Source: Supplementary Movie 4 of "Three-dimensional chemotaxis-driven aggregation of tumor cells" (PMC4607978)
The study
The authors embed human cancer cell lines in a basement membrane gel (Matrigel), film them for days to weeks, and measure the number, size, proliferation and velocity of cells and cell clusters. They compare several lines, mainly prostate cancer lines, and also use theory and simulations.

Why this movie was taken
It shows one of the lines compared, LNCaP, a human prostate cancer line. Cells were detached from standard plates, suspended as single cells in Matrigel and placed under the microscope, so the starting objects should be mostly single cells. No drug treatment or fluorescent marker is mentioned; the images are grey-scale bright-field. The picture appears to be one field stitched from four tiles (2 by 2), with seams visible, and is not four conditions. The printed label counts days, from 00 to 16 over 17 frames, consistent with one image per day. Scale bar 1 mm. The seeding density for this movie is not stated.

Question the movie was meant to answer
What happens to the size, number, shape and position of LNCaP cells or clusters during culture in a 3D gel?

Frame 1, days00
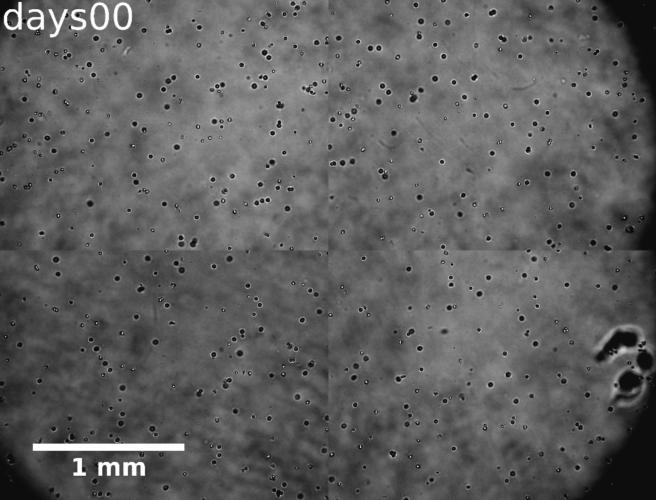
LNCaP cells come from a lymph-node metastasis of human prostate cancer. They keep epithelial traits, including the androgen receptor and E-cadherin, the adhesion protein that lets neighbours stick together. Here they sit in Matrigel, a soft gel rich in laminin and collagen IV that they can grip through integrins, and that also carries some growth factors. In other work LNCaP cells multiply slowly, doubling in roughly one and a half to three days (60–72 h in PMC13081089), and tend to clump. A multicellular cluster could therefore arise in two ways: one cell divides and its daughters stay attached, or separate cells move through the gel, meet and adhere. Following number, size and position together can help separate these routes, since division enlarges clusters in place while merging lowers their number.

At day 0 the population is dispersed: several hundred compact, round bodies lie scattered, mostly isolated, as expected of freshly detached cells that have not yet spread or built contacts. Some pairs and short groups may be incompletely separated cells, or cells at different depths overlapping in projection. Apparent size and texture vary partly through defocus, so the smallest, bright or granular bodies may be dying cells or fragments, or intact cells above or below the focal plane. The large dark objects at the well's edge are probably bubbles or debris. A single frame cannot yet show motility or division.

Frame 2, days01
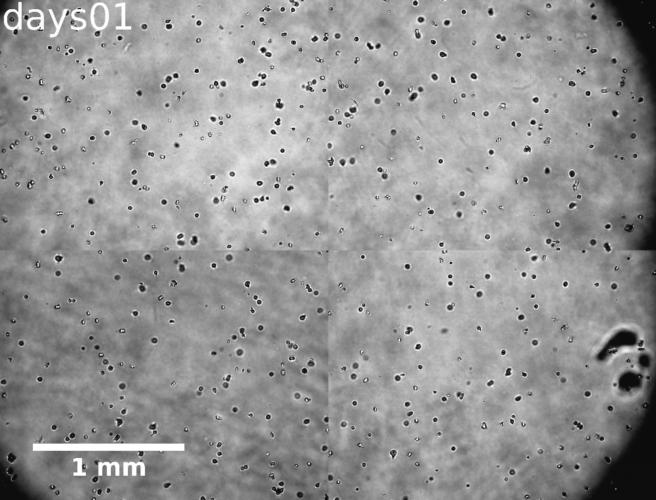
Over the first day, the LNCaP cells mostly stay where they were seeded, and some have probably begun dividing in place. The day 0 pattern of neighbours is still recognisable. Most cells have shifted by no more than about one cell width, and small settling of the gel could account for part of that, so there is little sign of migration or widespread merging.

Several cells that were round and single are now oval or two-lobed at nearly the same site, for example in the open gel inward of the large dark objects. Two daughters that remain attached after division, probably through E-cadherin, would look like this, and one day fits the faster end of the known cycle time. A cell changing shape as its integrins grip the matrix, or an overlapping pair turning in the gel, could look similar. Many other cells remain round and single, so progress is uneven. The small refractile bodies look blurrier or more irregular, and one far from the bubbles has stretched into a short row. Cells off the focal plane, some perhaps dividing, would look like this as readily as dying ones, so their fate cannot be read from texture.

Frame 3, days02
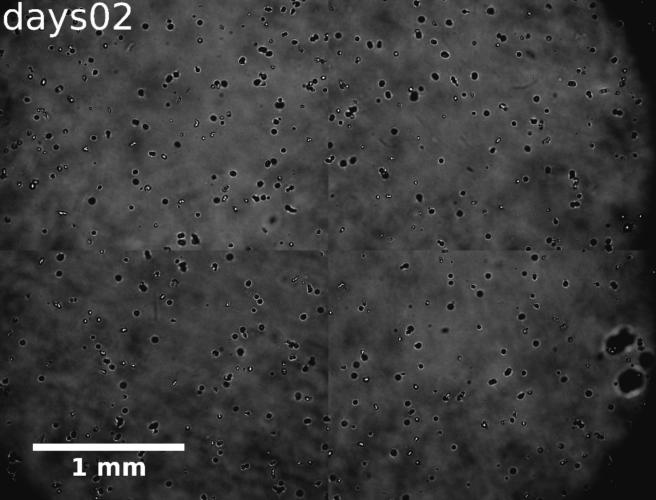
By day 2 the LNCaP cells are still building small groups where they were seeded, and the likeliest driver is slow, unsynchronised division with daughters staying attached. In the open gel inward of the bubbles, one cell that was round yesterday is now two-lobed at the same spot. Several other round cells have also become oval or paired, and some existing doublets are longer or more lobed.

Some close neighbours are also coming into contact. Above the centre of the gel, two dark bodies separated by a gap at day 0 now touch, with a small refractile body against them; growth of each may have closed the gap as much as movement. Two separate cells elsewhere, lying a cell width apart, kept their gap all day, so proximity does not always lead to contact.

Many cells are still single and round, perhaps in a lag after detachment or simply mid-cycle. One round body above the centre has lost about half its projected area in a day, which fits a dying, shrinking cell better than slow cycling, although a turn or change of depth could contribute. A cluster near the well's edge looks scattered, but this dim, speckled frame makes texture unreliable, and darkness cannot be compared between days.

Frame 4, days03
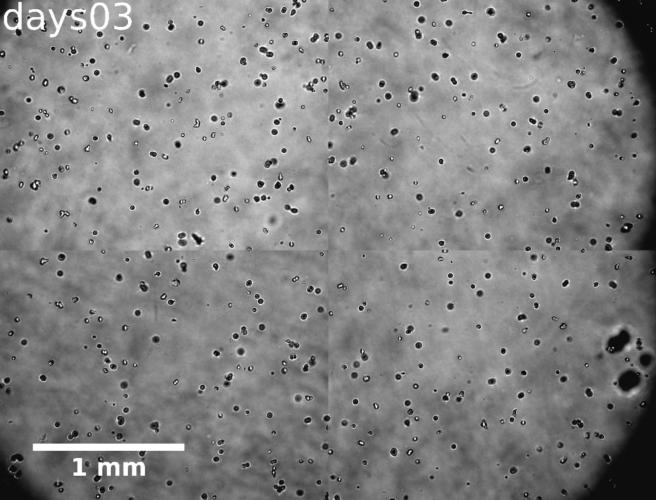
The LNCaP cells are still multiplying in place, so small clusters grow at the sites of their founders. In the gel inward of the bubbles, two compact bodies, one close to the bubbles, have become clearly two-lobed, and an oval one has broadened into two lobes, each without leaving its position. Two neighbours a cell width apart have kept their gap for another day, so merging remains unsupported there. Near the centre, however, a few other close pairs are now in contact, and several round cells have still not visibly divided.

Some earlier doublets now look shorter and rounder. Their daughters may be pulling together, since E-cadherin contacts and cortical actomyosin tension can compact a cell pair, but a doublet turning end-on in the gel would look the same.

A few single cells are probably being lost. One in the gel inward of the bubbles and one on the far side have shrunk abruptly to small compact bodies without moving, as an apoptotic cell would. The refractile bodies are a different matter: one on the far side has become wider and many-lobed, so at least some of them are living cells lying off the focal plane.

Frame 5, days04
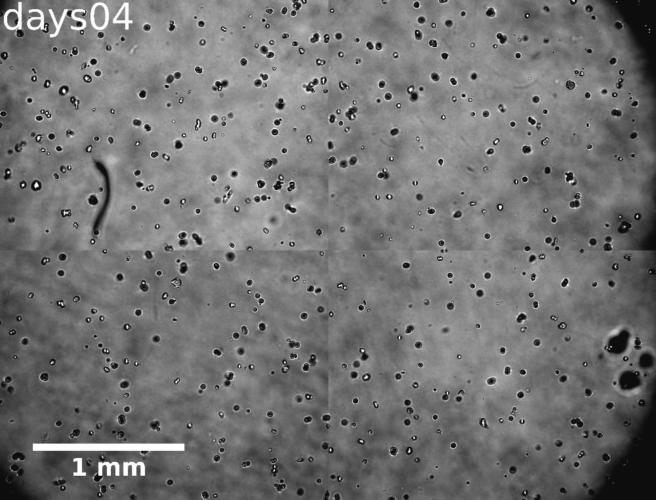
The LNCaP cells are still enlarging their groups where they were seeded, at an uneven pace that fits slow, unsynchronised division. In the gel inward of the bubbles, a neighbour of an upright doublet has broadened at its original site. Refractile bodies on the far side are growing too: two are now wider, bright-centred groups, so they are living founders probably lying off the focal plane.

The upright doublet itself was already two-lobed on days 1 and 2 and looked round only on day 3. Its lobes have probably turned back into view, so this is not a new division, and outline alone is a poor count of cells. Another existing doublet has changed its tilt in the same way.

Most separate neighbours keep their gaps, but near the centre two cells that began about 50 micrometres apart now lie side by side in contact, a good candidate for local joining. Elsewhere, one of two cells a cell width apart has shrunk to about half its area since yesterday while its partner is unchanged, so it is probably dying. Toward the opposite edge, many cells share a small inward shift, part of a shrinkage of the whole pattern by about 0.4% in a day; the gel is probably contracting, and the cells are carried with it. The long curved object newly present there is probably a fibre.

Many cells remain single.

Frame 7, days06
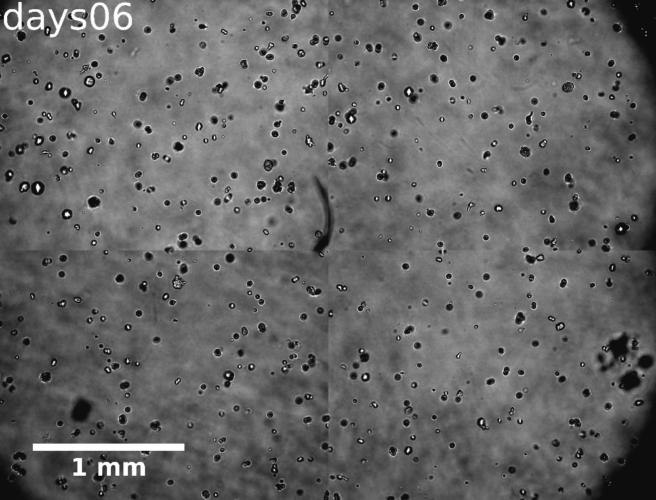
The LNCaP groups are now pulling into rounder, tighter bodies as well as growing in place. Near the centre of the gel, an elongated doublet and a short row of cells have each shortened over two days. E-cadherin contacts spreading under actomyosin tension would probably shrink the exposed surface this way. The doublet also lost about a fifth of its projected area, so a turn end-on or loss of one cell remains possible there.

Another candidate for local merging appears: two neighbours lying a narrow gap apart drew closer by day 5 and are now in contact. Both were also enlarging, so growth may have helped close the gap. Most other neighbours have held their positions, so any joining is still local.

The growing groups widen by about 13–16% a day, roughly half as much volume again, which steady division alone could supply. Some have bright centres, probably because thicker, rounder clusters focus light; this does not establish a lumen. One granular, ragged body has enlarged, probably a loosely bound cluster of living cells, though degeneration of part of it cannot be excluded.

Not every founder that grows survives. Above the centre, a single round body that had enlarged steadily to day 5 has collapsed to about a third of its area, most simply explained by death. Many small single bodies show no growth.

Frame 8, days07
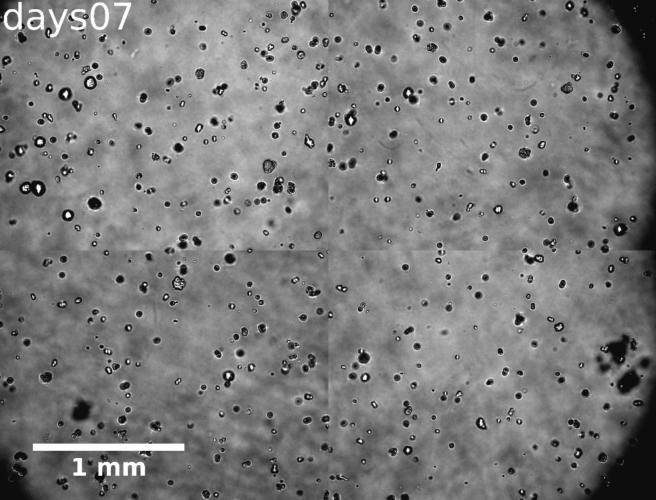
The LNCaP groups are consolidating this day as well as growing: cells already in contact pull together into bodies with one continuous outline. In the gel inward of the bubbles, a bright body with a ragged tail of small attached pieces has become smooth and teardrop-shaped, and a round cell with a small knob on top now looks single and round. Near the centre, a group of three distinguishable cells has become one broad, rounded cluster. E-cadherin contacts widening under cortical tension would probably produce this, much as surface tension rounds a droplet, although loss of loose fragments could also smooth an outline.

The large ragged body from day 6 is now rounder and better bounded, so a loosely bound, compacting cluster fits better than degeneration.

Consolidation remains local. Most bodies keep their sites, and several close neighbours still have gaps, so long-range migration is not supported. Growth is concentrated in a minority: the enlarging clusters are about 14% wider than yesterday, close to half as much volume again, while many small bodies are unchanged. Cell loss continues alongside, since one round body above the centre has broken down into two small pieces. The curved object has vanished, confirming it was not cellular growth.

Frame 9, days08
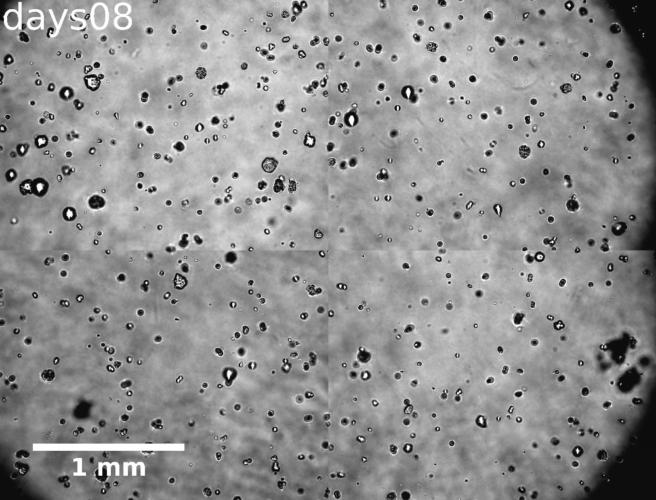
The LNCaP groups are still both growing and consolidating, with the two processes at different stages in different groups. Inward of the bubbles, a three-lobed cluster has closed its notches into one compact body, and a lobed body beside a darker neighbour has become round. Near the centre, two touching bodies now share one teardrop outline, a local fusion consistent with E-cadherin contacts spreading under cortical tension. Meanwhile several round cells near the bubbles have turned oval at their original sites, as expected if slow division continues, and one small cluster has become more clearly four-lobed.

Rounding is not uniform. A previously round body has drawn out a pointed end, and two larger clusters have become angular. Their cells may be gripping the matrix through integrins, dividing unevenly or rearranging after joining; a day between frames cannot separate these.

Separate neighbours mostly keep their gaps, and many small bodies are unchanged, so joining remains confined to cells already touching or nearly so.

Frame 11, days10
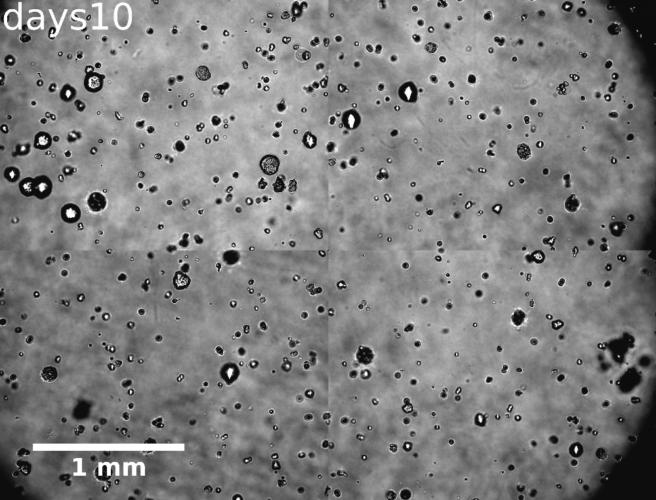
The LNCaP population is becoming more unequal: a minority of clusters is enlarging and rounding in place, while most small bodies barely change. On the side away from the bubbles, an angular cluster has become a broad sphere, and another has smoothed into an oval, so at least some of the angular shapes I noted at day 8 were temporary. One teardrop-shaped body has also shortened. Continued division would supply the added volume, while E-cadherin contacts and cortical tension probably round the surface.

Local joining also contributes. A bright cluster near the top of the gel still had a small dark neighbour against it at day 9, but by day 10 has a larger, nearly continuous outline, consistent with incorporation.

The opposite happens nearer the well's edge, where a granular cluster loosens by day 9 and is a loose group of small round bodies by day 10. Weak adhesion or cell death could explain this. Granular texture alone does not predict it, since other granular clusters remain intact or grow. Sites are mostly retained, so long-range migration still lacks support.

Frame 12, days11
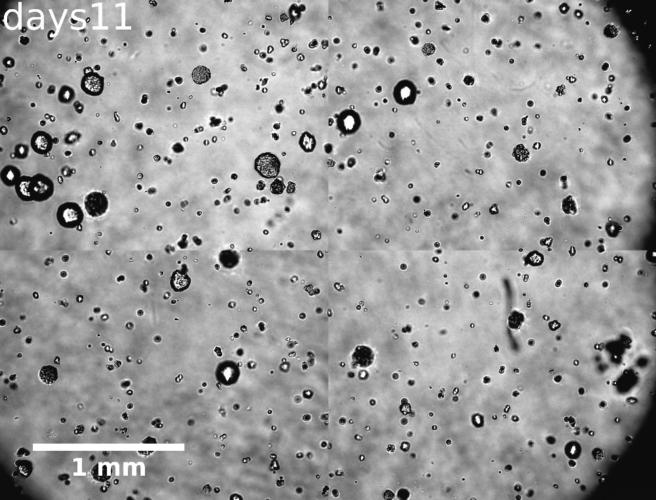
The largest LNCaP clusters make their biggest daily step so far, widening the gap between them and the many small bodies that hardly change. They are about 20% wider than yesterday, which for spheres is over 70% more volume, against the usual 40–55% a day. Above the centre of the gel, two thick clusters that were somewhat angular are broader and rounder, and the large granular sphere nearby has widened too. Division inside the clusters, with E-cadherin contacts and cortical tension rounding the surface, probably explains the growth. Its speed need not mean a burst of division: the gel also contracted nearly twice as much as on the previous day, so this interval may simply be longer than one day. A body toward the well's edge that looked smooth has become larger and bumpy, as expected if its cells are multiplying.

Local joining may continue: a cluster with a dark neighbour pressed against it is now larger and oval, with only a small remnant protruding. Rounding still has exceptions, since one nearly spherical cluster has become elongated and angular.

The loosened group near the edge has drawn closer together, so cell death there is less likely; weak, reversible adhesion fits better, though refocusing could contribute. Neighbour patterns persist through a common inward shift of the gel, so directed migration remains unsupported.

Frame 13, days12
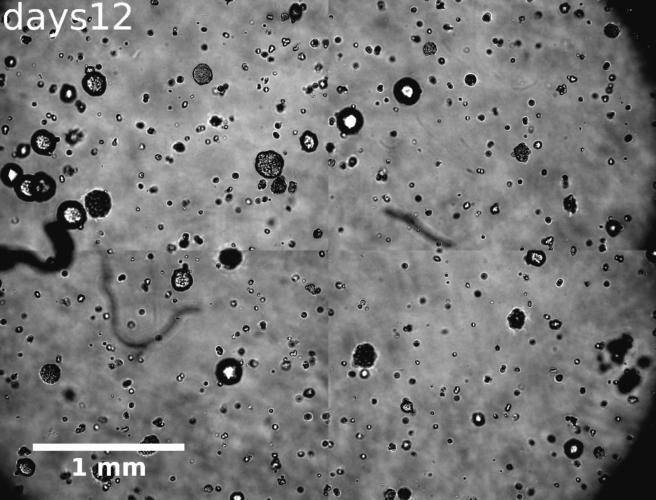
The LNCaP clusters are still enlarging in place, and several have relaxed toward rounder shapes. Above the centre of the gel, two thick clusters that were oval or uneven yesterday are nearly circular, and a smaller angular one beside them has shortened and rounded. This again makes angularity look temporary: cells probably divide or join, then E-cadherin contacts and cortical tension smooth the surface. Toward the well's edge, a compact dark body and a bright-centred one are both broader at their original sites, which fits continued division.

Smoothing is not universal. A granular cluster in that region has grown more uneven, with small cells or lobes bulging from its margin, so some groups may adhere less tightly or add cells faster than they can rearrange. The loosened group nearby still shows separate lobes.

Close pairs beside these clusters keep their gaps, and many small bodies are unchanged, so long-range migration remains unsupported. The new long, curved objects are probably fibres, not cell outgrowths.

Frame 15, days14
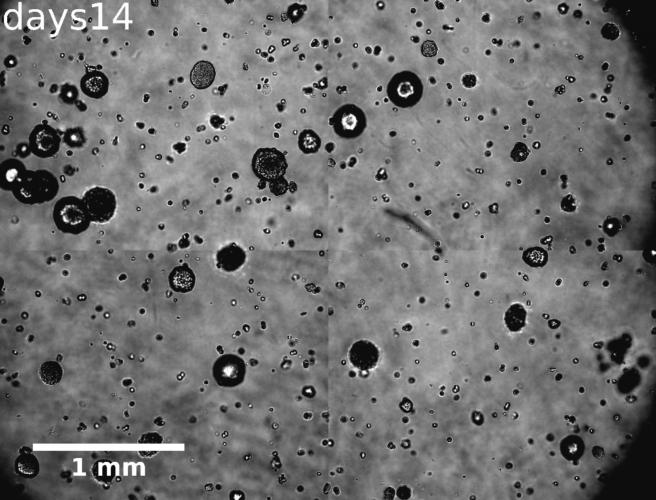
The LNCaP clusters are still adding volume, and some are now large enough to grow into their neighbours. On the side away from the well's edge, a granular cluster and a bright-centred one were separated by a narrow gap; they touch by day 13 and overlap by day 14. Their centres have barely moved while both have widened, so division within them probably closed the gap, not migration. They keep separate outlines, so fusion is not established, and they may partly overlap at different depths.

Rounding continues too: in the lower half of the gel, an angular dark cluster becomes nearly circular, and a bumpy one nearer the edge becomes a smooth oval. Cells rearranging under adhesion and cortical tension would do this.

Several bright centres have shrunk or gained a dark middle. More cell layers scattering light is the simplest explanation; at about 0.2 mm across, poor oxygen supply inside is possible, but necrosis cannot be read from this. Many small bodies remain unchanged.

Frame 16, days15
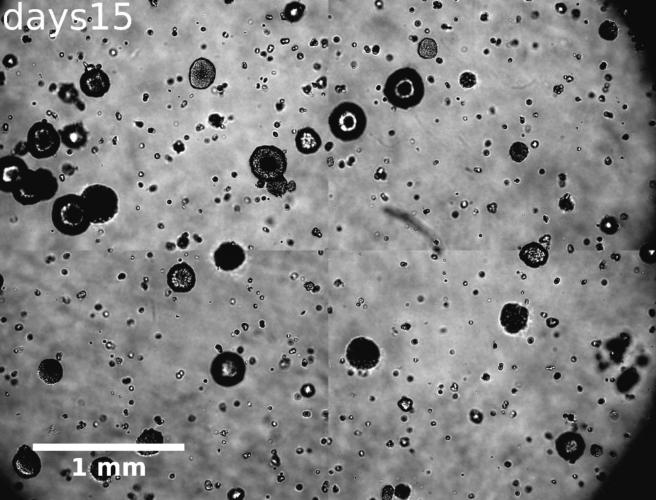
The largest LNCaP clusters are still growing by adding cells in place. The touching pair on the side away from the well's edge, and the dark sphere below it, are each roughly 9–12% wider. If they are near-spherical, that is about 30–40% more volume in a day, or a doubling in about two to two and a half days. This is close to, or a little faster than, a doubling time reported for LNCaP (60–72 h, PMC13081089), so most of their cells are probably still cycling; some resting or dying cells cannot be excluded, and focus makes the estimate rough. The pair overlaps more with little movement of its centres, supporting growth into contact; a continuous boundary remains unproven.

Light transmission keeps falling inside several clusters. The two bright-centred spheres above the gel's centre now show clearer rings around dark middles, and others have dimmed. Thicker, denser tissue probably explains this better than a hollow lumen; poor oxygen supply or death remains possible.

Rounding stays uneven: a dark oval nearer the edge has broadened but become squarer. Small bodies mostly hold their sites and sizes.

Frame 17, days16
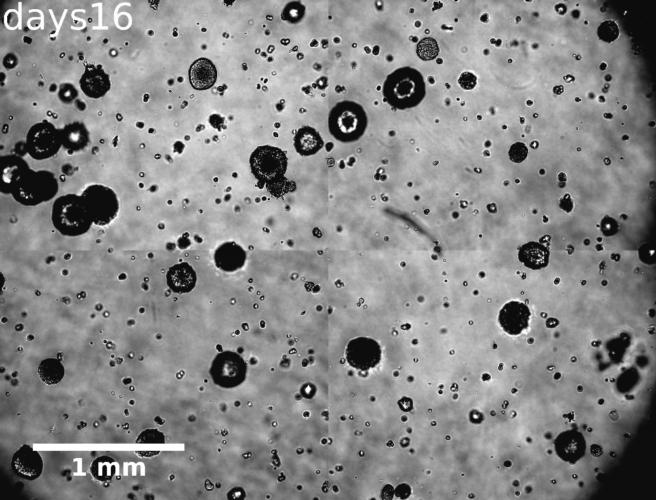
The LNCaP clusters grow unevenly this day, and the largest have nearly stalled. Those already about a quarter of a millimetre across barely widen, while most clusters under 0.2 mm, and those nearer the well's edge, gain up to about a tenth. Poor oxygen or nutrient supply inside, or crowding, could slow the largest; the gel also contracted less than yesterday, so the interval may be shorter than a full day. The dark cluster nearer the edge that had turned squarer is about a tenth wider and nearly circular, so its squareness was temporary: cells probably divide unevenly, then adhesion and cortical tension round the surface. The granular cluster above it instead broadened with an angular outline, and the small group beside it remains distinct.

Contact still spreads. On the far side, two clusters separated by a sliver now touch with little movement of their centres, though overlap in depth is possible. Several granular or bright centres have darkened, as expected of thicker tissue; the two rings have become ragged, which gives no firm evidence of a lumen.

Over sixteen days, a minority of founders produced large, rounded clusters through probable division and local joining. Most small bodies barely grew, perhaps quiescent or dead. Apart from a uniform inward contraction of the gel by about 4%, sites held, so long-range migration was not evident.

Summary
LNCaP cells, seeded singly in Matrigel, behave as non-migrating founders. Some probably divide and keep their daughters attached, while E-cadherin contacts and cortical tension probably round the groups; neither molecule was imaged. At day 0 several hundred compact bodies were mostly single. By days 1–4 many had become doublets or short groups at the same sites, a few close neighbours had come into contact, and a few single cells had shrunk abruptly, probably dying. From about day 6 touching cells pulled into tighter bodies. By day 8 a minority was clearly outgrowing the rest, and two large clusters on the far side already touched. On most days these winners widened by 11–16%, about 40–55% more volume, enough for in-place division at a doubling time near two days. Their largest step was between days 10 and 11 and their smallest between days 15 and 16; the days may be unequally spaced. By day 16 some thirty to forty clusters over 0.1 mm stood among many small, barely changed bodies, the largest slightly over a quarter of a millimetre across. Several large clusters trace back to a single round body at day 0; others began as two or more neighbours.

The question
Answer: largely. Size is clear: the typical body stays near 40 micrometres after day 8 while a minority grows to 0.1–0.28 mm. Of 230 bodies that could be followed from day 3 to day 16, about half stayed within a quarter of their starting diameter and about one in fifteen more than tripled; the largest, touching ones are under-counted here. Position is clear: the whole gel contracted evenly by about 4%, and once that is removed the followed bodies moved only about 10 micrometres (median). The same contraction occurs in the paper's DU145 movie, so it is not specific to LNCaP. Shape is fairly clear: single cells become doublets (day 3), then lobed, angular or teardrop clusters (day 8), then mostly rounded ones (days 12 and 16), with exceptions. Number is less certain: detectable bodies fell only slightly, from roughly 450 at day 3 to 400 at day 16, and the count cannot separate merging, death, overlap and focus. Growth in place is best supported as the main route, with local joining contributing. Daily images cannot exclude brief movements.

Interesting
First, founders diverge strongly: close neighbours in the same gel end very different in size. A few round bodies lost half or more of their area within a day and never recovered, which suggests death; most small bodies simply stayed the same and could be dead, quiescent or inhibited. The divergence is clear, its cause mostly unknown. Viability dye, EdU and regrowth of picked small bodies would separate these.

Second, early appearance does not predict fate. Small, refractile, irregular bodies that could pass for debris at days 0–3 became some of the largest clusters, probably because they lay off the focal plane. Later, some clusters stay dark, some are granular, and two bright-centred ones develop rings. This could reflect depth, packing, lumens or dying cores. I am confident they differ, but not why. Confocal sections stained for actin, cleaved caspase-3 and a hypoxia marker would tell.

Third, clusters alternate between angular and round, and one group near the edge loosened and then drew closer. Adhesion may be reversible and compete with growth and matrix grip. I am moderately sure of the shape changes, less of the mechanism. Hourly imaging with labelled nuclei, with E-cadherin blocking or myosin inhibition, would test it.

